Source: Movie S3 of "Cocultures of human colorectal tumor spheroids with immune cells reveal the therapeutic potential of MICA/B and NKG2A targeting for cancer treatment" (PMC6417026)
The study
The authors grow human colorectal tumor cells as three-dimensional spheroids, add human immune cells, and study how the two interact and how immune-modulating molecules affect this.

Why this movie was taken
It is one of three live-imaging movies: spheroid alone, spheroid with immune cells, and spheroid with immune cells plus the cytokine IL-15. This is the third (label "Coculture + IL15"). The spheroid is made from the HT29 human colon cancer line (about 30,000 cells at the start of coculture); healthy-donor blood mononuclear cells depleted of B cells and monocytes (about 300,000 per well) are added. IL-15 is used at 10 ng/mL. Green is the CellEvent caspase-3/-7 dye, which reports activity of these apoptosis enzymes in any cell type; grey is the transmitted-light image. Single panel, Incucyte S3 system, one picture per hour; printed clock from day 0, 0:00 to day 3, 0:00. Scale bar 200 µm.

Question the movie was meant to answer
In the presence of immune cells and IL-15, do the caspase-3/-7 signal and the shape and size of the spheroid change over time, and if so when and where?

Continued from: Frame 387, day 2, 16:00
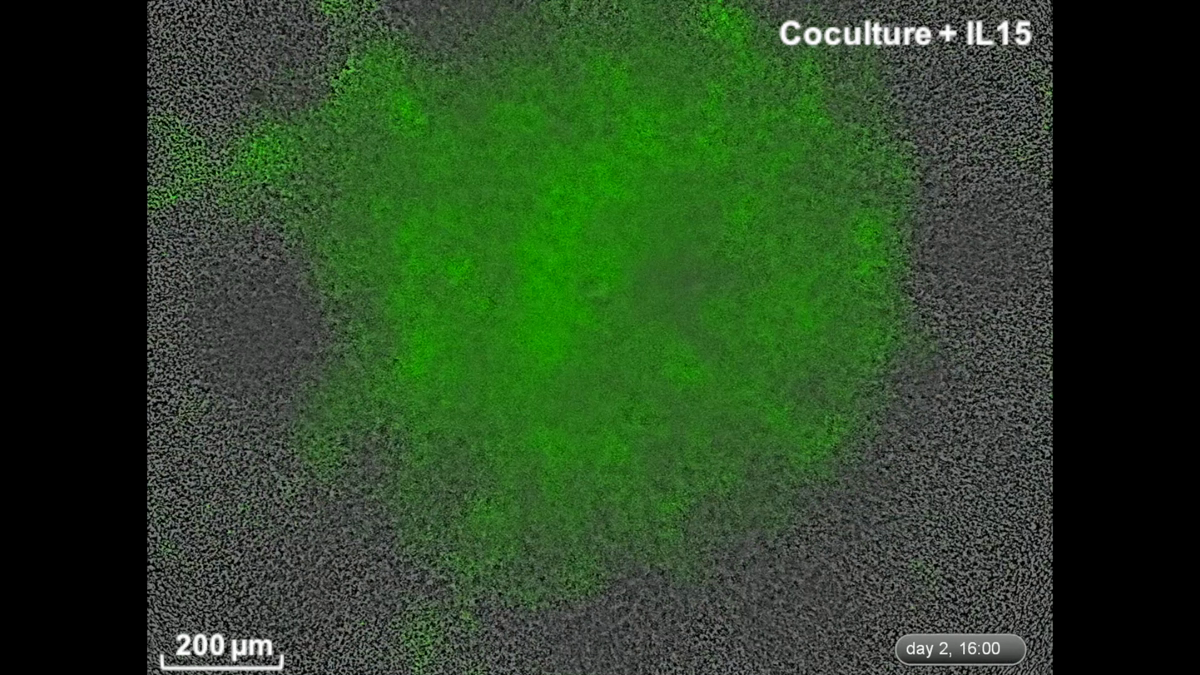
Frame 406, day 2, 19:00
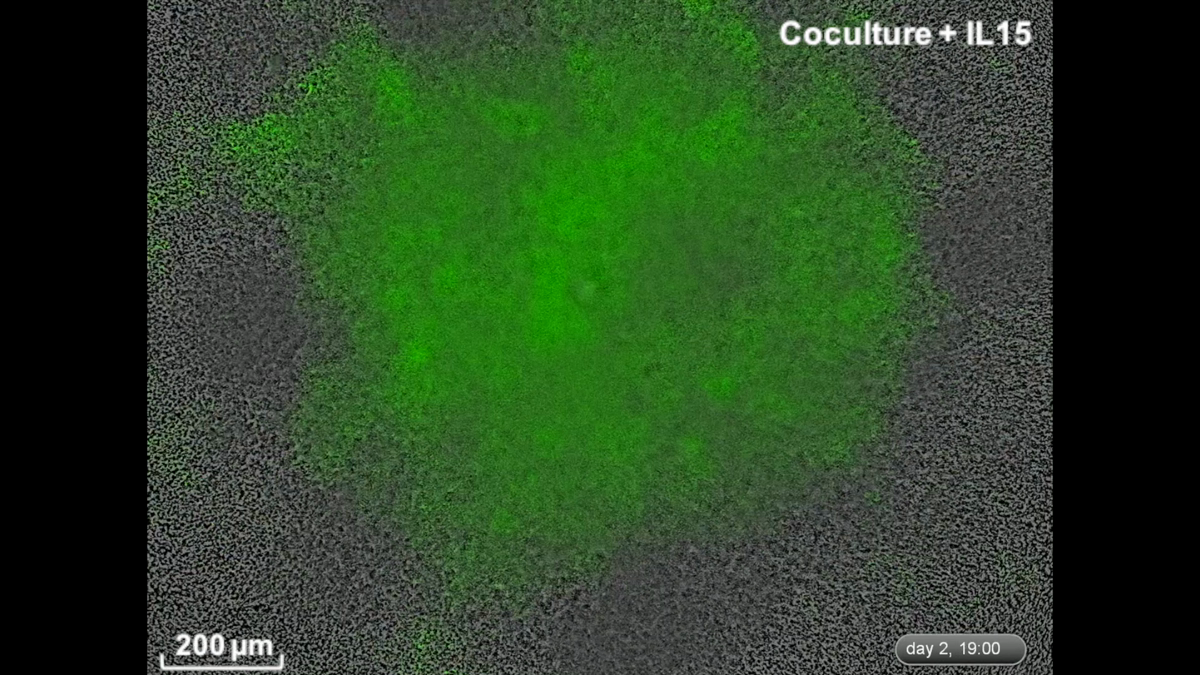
Caspase-3/-7 activity stays at its plateau while positive cells and material rearrange within the mass, which remains about 1 mm across. The dim zone right of the old centre persists but becomes broader and less sharply defined by 18-19 h, and signal evens out below it. Such hourly reshaping suits a signal-poor lymphocyte layer shifting over the tumour somewhat better than dye loss from secondary necrosis alone, though both may contribute. The right-edge clumps change position at 17-18 h and blur by 19 h, so they were probably loose, mobile aggregates of dying cells or debris rather than fixed killing sites.

At the upper left, the positive patch becomes more broadly joined to the mass, probably as dying cells gather between them. The presumed lymphocyte cluster below it loses its round outline again but stays nearly signal-free, and similarly dim, smooth patches stand out beside the right and lower edges. Many lymphocytes there probably remain viable, but whether they are still killing HT29 cells cannot be told.

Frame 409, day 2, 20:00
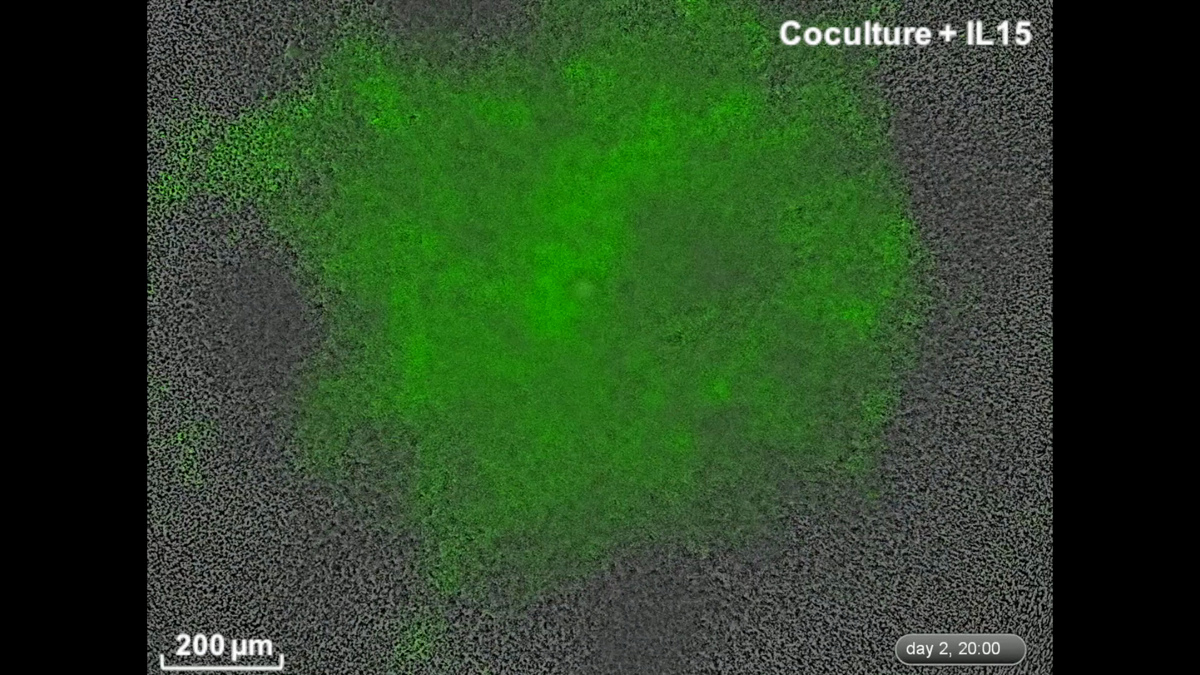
Caspase-3/-7 activity holds its plateau, and the past hour brings mainly local rearrangement in a mass still about 1 mm across. The dim zone right of the old centre sharpens again and widens to roughly 200–250 µm. Its return in the same place after blurring makes my 19:00 preference for a shifting lymphocyte layer less secure: long-dead cells losing dye could persist there while mobile cells above alter its outline.

The upper-right border draws in by roughly 50 µm beside a smooth, signal-poor band, probably where lymphocytes have moved or positive cells have dispersed. Small positive clumps stand out again farther down the right edge, consistent with loose dying cells regrouping or new local apoptosis.

At the upper left, the positive patch spreads outward into a looser band, so its material is not steadily compacting. The presumed lymphocyte cluster below rounds up again, nearly signal-free, suggesting that its cells remain viable and motile.

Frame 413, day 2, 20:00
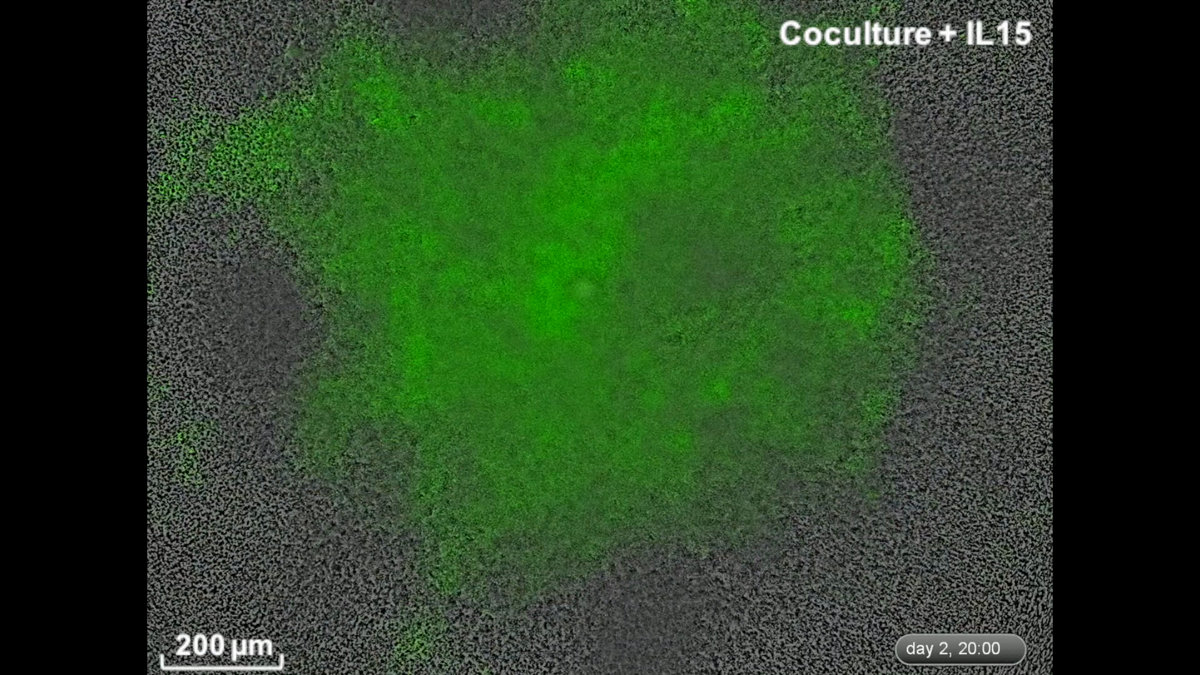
The mass, its caspase-3/-7 pattern and the surrounding lymphocytes show no change, because the clock stays at day 2, 20:00 and the same hourly picture is being held. The stillness therefore says nothing about whether killing has slowed or lymphocytes have stopped moving. The dim zone right of the old centre, the loose positive band at the upper left and the nearly signal-free presumed lymphocyte cluster below it are all as I described them, and whether the dim zone reflects dye loss from long-dead cells or a covering lymphocyte layer remains open.

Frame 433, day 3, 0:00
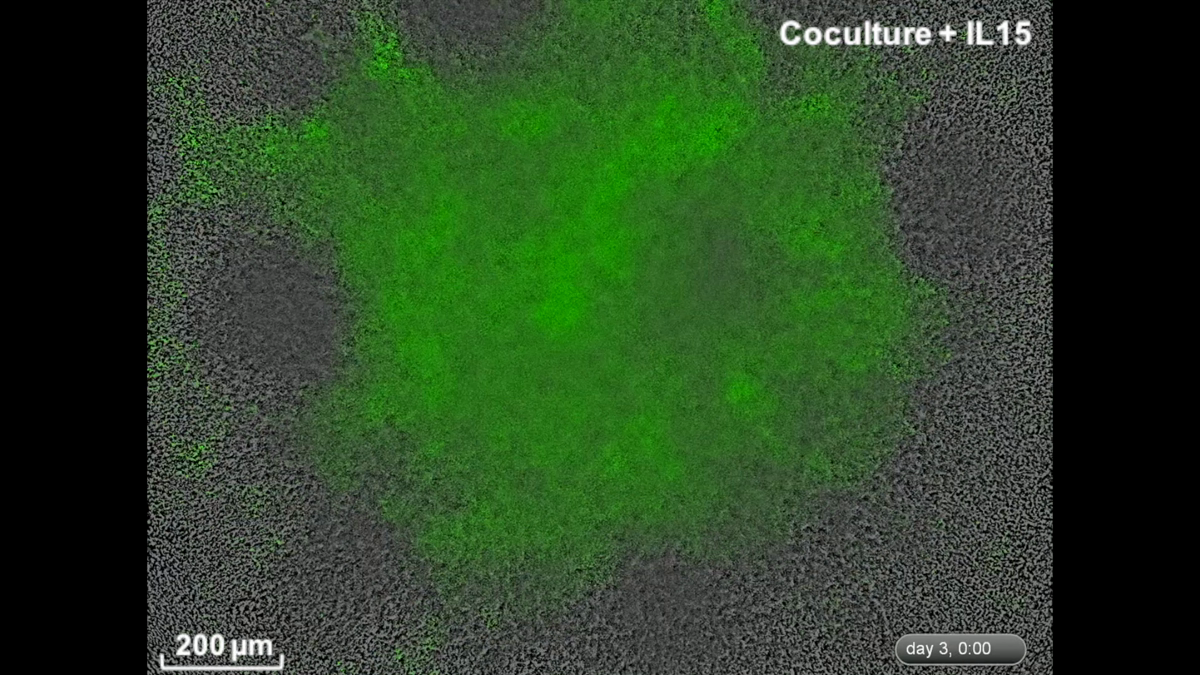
Caspase-3/-7 activity ends the three days on its plateau, still spread through a mass roughly 1 mm across, while the lymphocyte clusters around it tighten and press in. The presumed cluster on the left rounds up to about 200 µm and its inner border advances roughly 50 µm, indenting the mass; the smooth band at the upper right also becomes a rounded cluster. Both stay nearly signal-free, so many lymphocytes probably remain viable and motile. Positive material is confined to lobes between clusters at the top, and scattered positive cells increase beyond the left cluster, probably dispersed dying tumour cells or lymphocytes.

The dim zone right of the old centre holds its place for four hours, which suits dye loss from long-dead cells, yet its smooth texture resembles the clusters, so a resident lymphocyte aggregate remains possible.

Overall, the compact, core-labelled spheroid has become a broad, loosened, caspase-positive mass without discrete fragments. That fits lymphocyte killing, but IL-15's share requires the companion movies.

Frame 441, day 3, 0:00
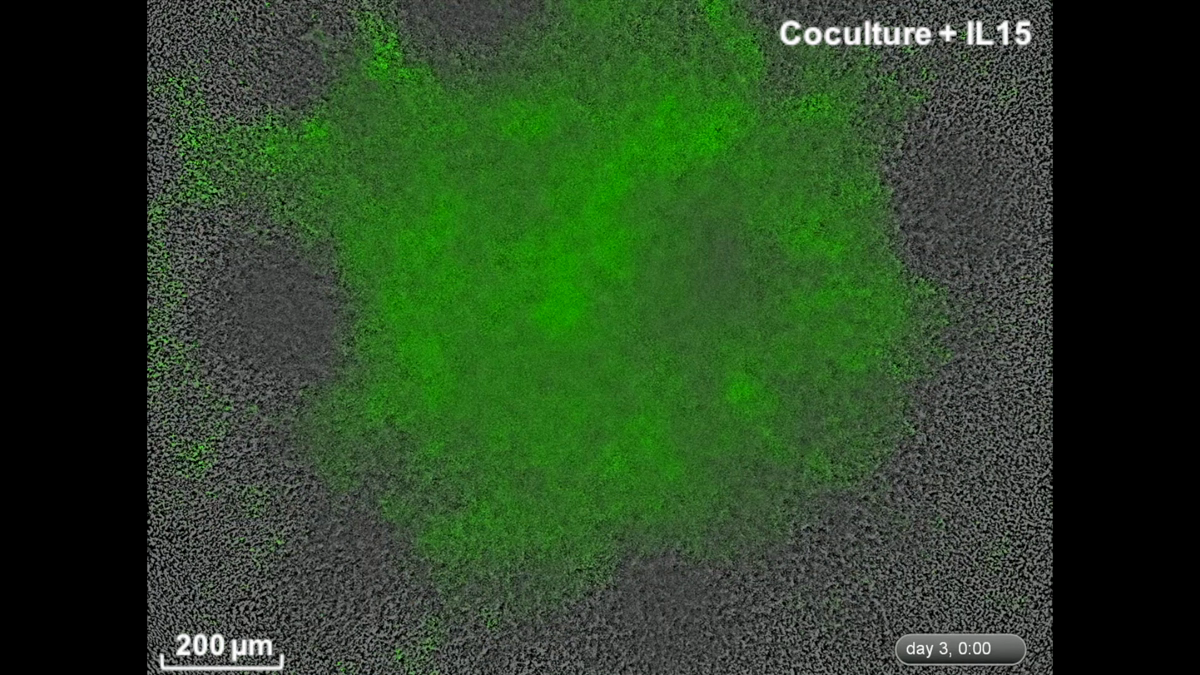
The tumour mass, its caspase-3/-7 pattern and the surrounding lymphocyte clusters are unchanged, because the clock stays at day 3, 0:00 and the last hourly picture is simply being held. This stillness cannot show that killing has ended or that the lymphocytes have stopped moving; the recording finishes with the broad, caspase-positive mass still about 1 mm across and the presumed cluster on its left flank still nearly signal-free.

What remains unresolved is which cells carry the signal, HT29 cells or dying lymphocytes, and whether the dim zone right of the old centre holds long-dead cells that have lost dye or a resident lymphocyte aggregate. One caution on my earlier wording: absence of caspase signal makes the cells in the clusters probably non-apoptotic, but does not by itself prove them viable.

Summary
Lymphocytes given IL-15 typically gain survival signals and cytotoxic proteins, which let NK and T cells trigger caspase-3/-7 in tumour targets. At 0:00 the HT29 spheroid is compact, about 600 µm across, with caspase signal in its core, probably from starvation, and a dimmer rim. From 3–9 h smooth patches, presumed lymphocyte clusters, form against the border and merge over it, and the sharp outline fades, without a bright rim. From about 13–15 h weak signal appears outside the core, reaching the edge of a 650–700 µm mass almost all round by 23 h while the core itself stays unchanged. Signal rises steeply to day 1, 3:00, when signal-bearing cells already span nearly 1 mm; then the dense mass loses its edge and a smoother halo forms. Signal grows only about 15% more by day 2, 7:00, close to the display ceiling. Later it becomes patchy and a dim zone opens right of the old centre, while signal-poor patches round up and indent the mass by day 3, 0:00. This sequence fits lymphocyte killing and loosening of the tumour, but neither is directly seen.

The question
Yes, both change. Caspase-3/-7 signal spreads from the core (day 0, 0:00) to the outer mass (from 13–15 h; clear at 23:00), covers most of a structure nearly 1 mm across (from day 1, 3:00) and later becomes patchy (day 2, 16:00 to day 3, 0:00). The smooth round outline becomes broad, irregular and lobed, without discrete fragments. The companion movies support a role for both additions. The spheroid alone stays compact, with core-centred signal, for three days. With immune cells but no IL-15, the border stays visible for most of the first day, and signal exceeds its starting level only from about day 1, 18:00, spreads to one side and roughly doubles by the end, against about 3.5-fold here. Each condition is a single spheroid and strong signal is clipped, so this is a comparison of timing and pattern, not a dose effect. The movie answers only partly for the spheroid itself, because covering lymphocytes hide the tumour border and the dye marks any apoptotic cell.

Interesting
1. Smooth, nearly signal-free patches form against the spheroid from about 3 h and out in the carpet from about 14–15 h, with positive cells concentrated between the later ones. Such discrete outlying patches are not evident in the coculture without IL-15. They may be aggregates of activated, non-apoptotic lymphocytes. Moderately confident about identity, less about viability. Test with labelled lymphocytes, CD3/CD56 staining and a viability dye, with and without tumour.

2. The spheroid's sharp border fades by 6–9 h, hours before signal spreads outward. It stays sharp without immune cells and fades much later without IL-15. Lymphocytes may cover or loosen the surface before killing it. Moderate confidence that cells cover the border, low that it loosens. Test with confocal z-stacks of differently labelled HT29 cells and lymphocytes, plus E-cadherin staining and perforin or caspase inhibition.

3. A dim zone opens right of the old centre from about day 2, 7:00–8:00 and stays to the end. It could hold secondarily necrotic cells that have lost dye, or a lymphocyte aggregate over or inside the tumour. Low confidence in either. Test with a membrane-impermeant DNA dye during imaging and endpoint sections stained for CD45, EpCAM and cleaved caspase-3.

